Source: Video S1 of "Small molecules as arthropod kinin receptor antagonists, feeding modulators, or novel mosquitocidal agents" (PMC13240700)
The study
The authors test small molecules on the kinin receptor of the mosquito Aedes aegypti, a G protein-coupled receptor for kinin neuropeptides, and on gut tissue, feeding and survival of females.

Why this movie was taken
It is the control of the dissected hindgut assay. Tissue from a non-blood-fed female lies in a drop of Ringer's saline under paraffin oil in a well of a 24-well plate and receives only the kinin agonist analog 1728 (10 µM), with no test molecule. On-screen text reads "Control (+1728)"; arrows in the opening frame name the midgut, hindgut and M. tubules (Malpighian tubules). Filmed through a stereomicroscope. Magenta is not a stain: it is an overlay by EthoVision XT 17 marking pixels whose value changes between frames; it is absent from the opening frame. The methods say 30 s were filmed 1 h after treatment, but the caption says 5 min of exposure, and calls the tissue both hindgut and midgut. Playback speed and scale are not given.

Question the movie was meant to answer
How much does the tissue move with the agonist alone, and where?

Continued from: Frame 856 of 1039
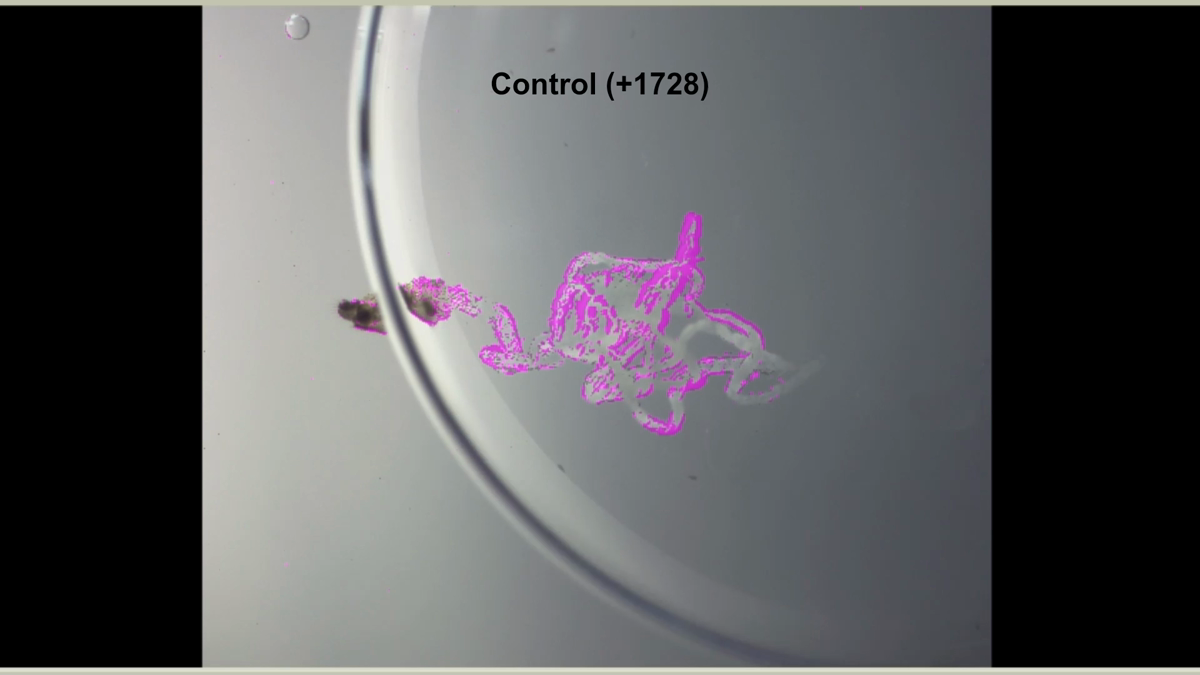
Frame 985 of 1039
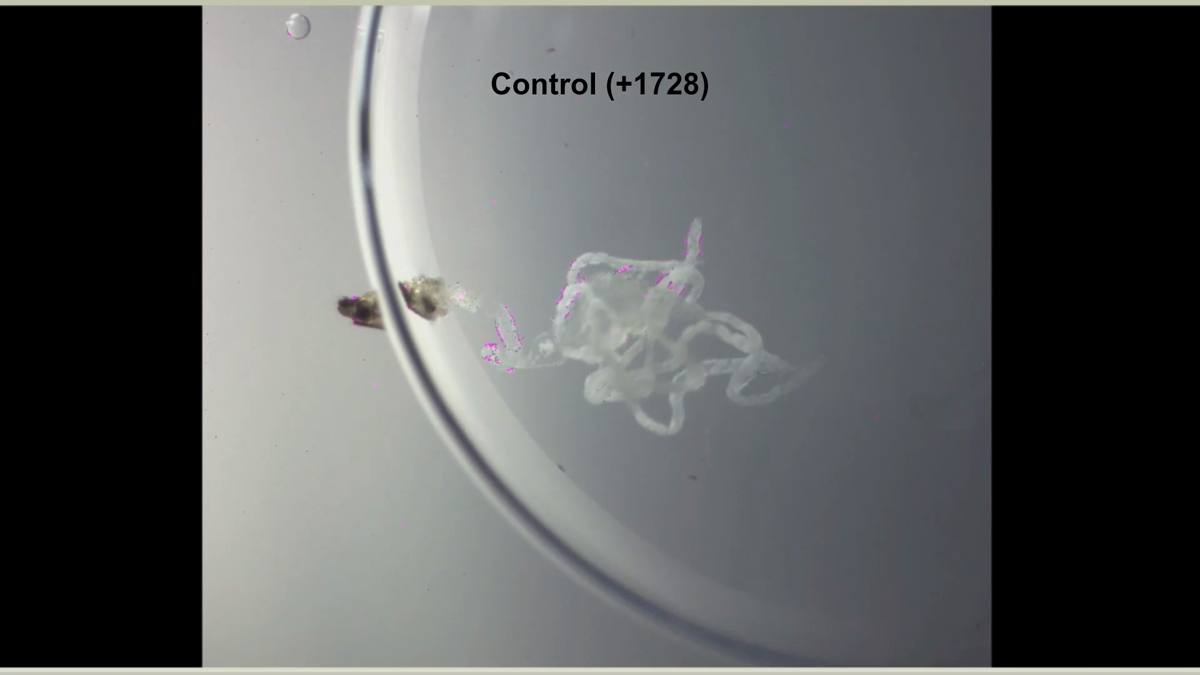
The gut completes its strong bout, rests, then begins to move weakly again. Around frame 865 the overlay clears from the lobe and lower loop while the upright tubule end stays drawn toward the cuticle; by frame 877 marks line hindgut, midgut and tubules again as the end swings back, and they are almost gone by frame 899. That repeats the earlier pull, short hold and release, which contracting and then relaxing visceral muscle, with falling calcium, would explain. The organs then hold still through frame 963.

By frame 985 sparse marks line both walls of the hindgut bend, the tubule edge beside the midgut and the upright tubule, leaving the lobe, lower loop and far loops almost clear. The first two bouts opened with much the same faint pattern, so another bout is probably starting, with the hindgut among the first parts to move. A small isolated hindgut contraction tugging nearby tubules would look alike. No narrowing is visible, and kinin receptor drive and spontaneous pacing remain equally possible. The cuticle again stays flagged well into the rest as it creeps further along the well rim, a slow passive movement that follows the bout.

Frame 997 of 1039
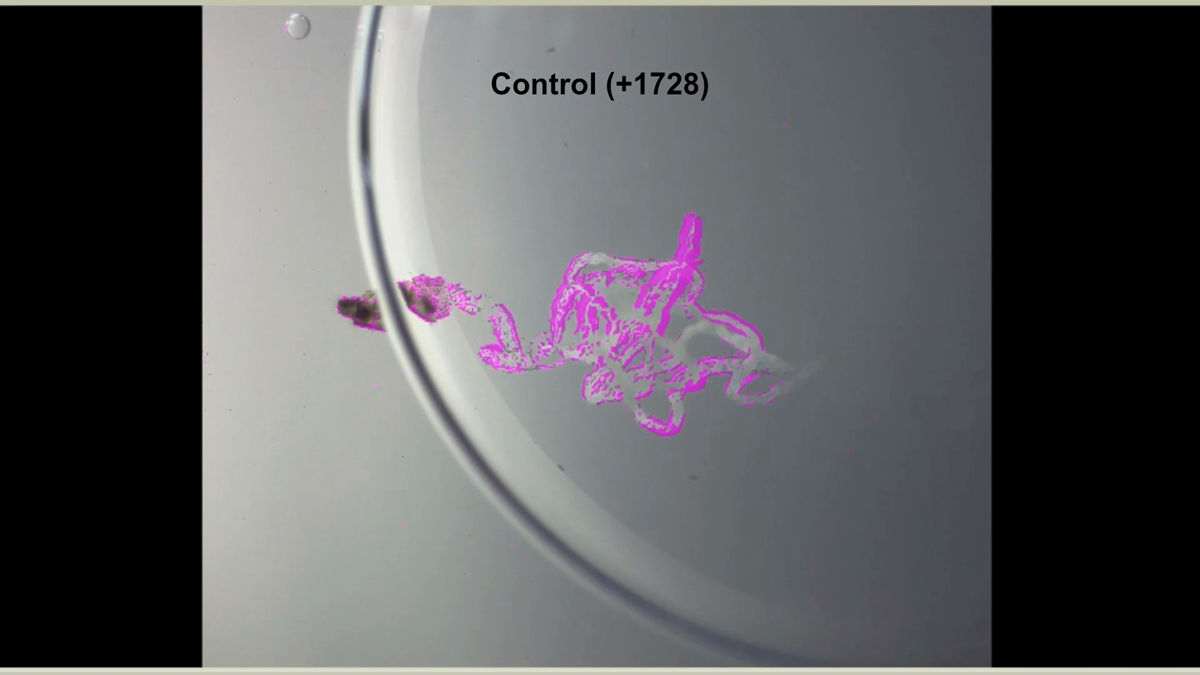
The gut launches into a full strong bout: the faint movement at frame 985 becomes, in the next fresh image at frame 995, dense overlay over the hindgut, junction, midgut, lobe and upright tubule. That image is still the one held at frame 997, so how the bout develops cannot be read.

The first marks included both walls of the hindgut bend, while the junction, lobe and lower loop were still clear. The first bout opened with the hindgut similarly favoured, which fits hindgut muscle contracting early, probably as calcium rises. Tubule edges were marked at the same moment, though, so the order is not settled. The upright end has shifted slightly toward the cuticle, repeating the pull on passive tubules seen before, and the farthest loop tips are again less marked. The inner cuticle, where the hindgut attaches, is newly marked as well, as when earlier bouts began. The outside droplet stays almost clear and the open saline carries no patch, arguing against a jolt. No narrowing is visible, and neither kinin receptor drive nor spontaneous pacing is excluded.

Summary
This isolated gut works without the brain: visceral muscle around the midgut and hindgut contracts and pulls on connected organs, while the Malpighian tubules probably ride along passively. In other work, kinin receptors in mosquito tubules and hindgut stimulate secretion and hindgut contraction [PMC12633732]; neither calcium nor secretion is visible here.

The film shows one held image until about frame 104, a new image every ten frames after that, and one held image from 995. The preparation rested until frame 165, then moved in seven bouts: 165–205, 275–314, 385 to about 474, 635–674, 695 to about 755, 855 to about 890, and from 985. The first three began 110 frames apart; later gaps between onsets ranged from 60 to 250. Small bouts are a pull, sometimes a short hold, and a release. The third was largest: it drew midgut and tubules toward the terminal cuticle while the hindgut bend bowed sideways (frames 427–436).

The organs returned to the same layout after the first two bouts but not after the third: at rest the midgut and tubules then lie about one tubule width nearer the cuticle (frames 1, 586). Muscle contraction is the likeliest driver, but I never saw clear wall narrowing.

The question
Partly answered. With the agonist alone, the tissue moves repeatedly but intermittently. Strong bouts mark most of the hindgut, midgut and tubules (frames 175, 697, 856, 997), whereas rests leave almost nothing (frames 586, 835). Displacement is usually under a quarter of a tubule width, and more than one tubule width only in the third bout, greatest at the upright tubule. If the moving section is the 30 s in the methods, fresh images are about a third of a second apart and small bouts last one to two seconds.

Marked area is not contracting area. It includes dragged tubules, sometimes saline (frames 385, 415, 427), and a cuticle that is tugged slightly in some bouts and then creeps along the well rim for many frames. The hindgut probably contracts: it is among the first parts marked when bouts open faintly (frames 166, 985). The companion film, with antagonist before the same agonist, shows no comparable bout, which fits receptor drive, but it is one other preparation. Isolated mosquito hindgut also contracts spontaneously [PMC7255104], so without an agonist-free film the agonist's contribution cannot be measured.

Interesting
First, the third bout leaves the midgut and tubules nearer the cuticle, with the hindgut bend shifted about half as far (frames 1, 586), and the fifth adds a smaller shift of junction and lobe. This could mean sustained shortening of the front hindgut, or sliding in the saline. I am confident of the shift, unsure of its cause. Track fixed landmarks, measure hindgut length and tension, then relax the muscle in calcium-free saline.

Second, the two bouts with lasting shifts are also the two in which the saline beside the upright tubule brightens and recovers. In the third the brightening begins just before the tissue moves; in the fifth, after. A disturbed liquid surface may therefore add to these movements, but the other bouts lack it. I am fairly sure of the pattern, not its meaning. Film under a sealed, flat surface, with calcium imaging before and after adding 1728, saline and receptor-knockdown controls.

Third, bend and junction moved apart as the third bout ended (frames 447–457), and the bend shifted while the upright tubule held still at frame 727. Different gut stretches may shorten and relax at different times. My confidence is moderate for the first and low for the second; higher-magnification tracking of wall diameter and length with the tubules removed would test it.

